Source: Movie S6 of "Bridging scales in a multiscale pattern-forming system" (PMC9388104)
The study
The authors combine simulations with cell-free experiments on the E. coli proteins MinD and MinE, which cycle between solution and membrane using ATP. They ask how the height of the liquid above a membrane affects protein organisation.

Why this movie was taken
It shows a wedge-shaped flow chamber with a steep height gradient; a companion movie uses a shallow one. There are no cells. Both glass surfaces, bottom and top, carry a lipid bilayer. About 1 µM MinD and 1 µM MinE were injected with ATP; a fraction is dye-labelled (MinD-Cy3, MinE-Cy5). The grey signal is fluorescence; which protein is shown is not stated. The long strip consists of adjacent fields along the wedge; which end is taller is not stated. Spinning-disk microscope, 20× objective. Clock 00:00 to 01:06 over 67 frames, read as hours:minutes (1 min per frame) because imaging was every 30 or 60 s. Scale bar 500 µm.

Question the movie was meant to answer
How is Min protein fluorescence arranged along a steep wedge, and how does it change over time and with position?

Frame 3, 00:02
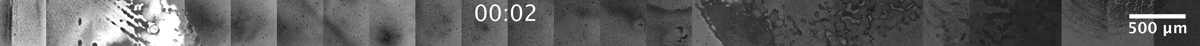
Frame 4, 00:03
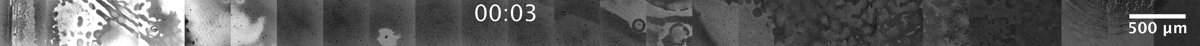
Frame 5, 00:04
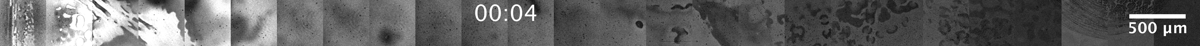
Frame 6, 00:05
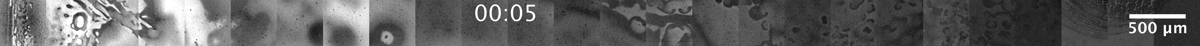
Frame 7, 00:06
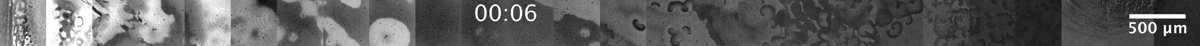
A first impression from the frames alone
The large spiral can be traced to one point-like spot that first makes a ring and then a hook. Frames: a small round spot is already present at 00:01. It is a small ring or spot at 00:02-00:04, a curl by 00:05-00:06 and a clear spiral by 00:07-00:10, all at nearly the same place, and it keeps this site to 01:05. Most other curls come from irregular islands and torn borders. Established: a ring is a target wave and must be broken to make a spiral; the broad protein-poor and protein-rich edge sweeping past this site could do that. Inference: a local membrane defect or particle may start as a pacemaker and become the spiral's anchor once a passing domain edge cuts its ring. The notes treat core persistence but not this origin.

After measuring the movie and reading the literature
One spiral starts at a speck, then drifts
In a cell-free film of bacterial Min proteins, one large spiral wave began as a round spot and closed ring centred on a tiny fixed speck, opened into a hook within about three minutes, and then drifted about 95 µm or more away; this was seen for one spiral only.

What cannot be tested comes first: there is no lipid dye, no placed defect and no imaging faster than one frame a minute, so cause and mechanism here are inferred from position and order alone.

Min proteins on a membrane oscillate, so a small region with a shifted phase can send out rings, and a ring that opens leaves free ends that curl into spirals. The first reader proposed that one large spiral arose this way from a point-like spot, which then anchored it. The first half holds up for this one spiral; the second does not.

At full resolution a dark disc at 00:01 becomes a haloed core, a closed ring at 00:03, a disc again, an eccentric ring at 00:05, a C at 00:06 and a two-ended spiral from 00:07. Disc and ring centres agree within about one pixel, or 9 µm. The ring is dark at all twelve angles at 00:03 and open at the upper right at 00:06.

A dark one-to-two-pixel speck at the same point is already there in the first frame and is the deepest in that field; only 0.6% of the field lies so close to so deep a minimum. Two other sites with early rings or a long-lived target also have a first-frame speck, but neither clearly became a spiral, so that is one of three.

The counts limit the claim. In this movie 3 of 16 disc sites lie on the deepest 1% of pixels, the typical disc lies at chance, and 8 of 11 equally deep specks host no disc. In the other movies the figures are 2 of 64, 0 of 21 and 1 of 16. Specks are therefore not the usual origin of spirals, and chance remains a serious rival here.

The anchor claim fails. The arms' centre begins to leave the speck after about 00:15 and is about 95 µm away by 00:29 while the specks stay put; later distances of 120-145 µm rest on an unchecked stage. The core also meets a seam between fields, hiding whether it is one spiral or a pair. What opened the ring is undecided: bands touch it, yet the gap is away from the first band.

The source paper does not discuss this in the passages and Figs. 2 and S2-S4 examined. Fig. S4 suggests by eye that files S6 and S7 are exchanged, so this is probably the shallow wedge. The principle is textbook (PMC6408547), and moving Min spiral defects are already reported (PMC8175580). What is left is a single neat example.

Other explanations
1. Chance: a phase hole from injection that fell on a speck. For: most discs have no speck (12 of 16) and most deep specks have no disc (8 of 11). Against: 0.6% local coincidence, and the weaker excess that remains without this site (p 0.038). About 0.35.
2. The speck anchors the spiral. Against: about 95 µm drift by 00:29 with a stable stage. Under 0.05.
3. A domain edge cut the ring. For: dark bands touch it at 00:03 and 00:05, and one in the next field meets its right side at 00:05. Against: the gap is at the upper right, away from the lower-left band; neighbouring fields are not simultaneous. About 0.35.
4. The ring opened from a phase gradient or changing conditions with no cutting edge. Not separable from 3 at 1 min sampling. About 0.5.
5. Artefact (camera dirt, repeated frames, seam). Specks differ between fields and no repeated frames appear, so unlikely for the early sequence; the seam does hide the later core.

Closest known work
Nearest, PMC6408547 (opened), Dictyostelium: states as established that dust or scratches in an unstirred oscillatory medium give target waves and that a broken wave creates a spiral. Same mechanism, different system.
PMC8175580 (opened), Min proteins in chambers of set height: homogeneous oscillations, travelling spirals, and continual creation, annihilation and movement of spiral defects near the transition. Same system; covers core motion in general; no single spiral traced to a speck in the passages read.
PMC6117030 (opened), Min simulations: spirals induced from a semi-annular initial condition; imposed, not observed.
PMC5217063 (abstract only): Min spiral rotations in closed chambers. PMC3561244 (abstract only): simulated spirals from target waves blocked by defects.
Left as new: one Min spiral whose birth on a pre-existing speck and later departure are both recorded.

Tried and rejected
Specks as a general origin: rejected by counts (3 of 16 discs in the deepest 1%; 3 of 11 equally deep specks host a disc; 2 of 64, 0 of 21 and 1 of 16 in the other movies). Earlier control shifts could cross field seams; repeated with a within-field null, similar result. Spiral versus target after the core met the seam: uninformative. Registration after about frame 40: unusable. Field overlap at the seam: no clear overlap (4.3 versus 2.9-4.6 at other seams). True period and propagation direction: not attempted because aliased. Neighbouring curls viewed: many arise from irregular islands and borders, none traced to a speck. First two scripts failed on an import.

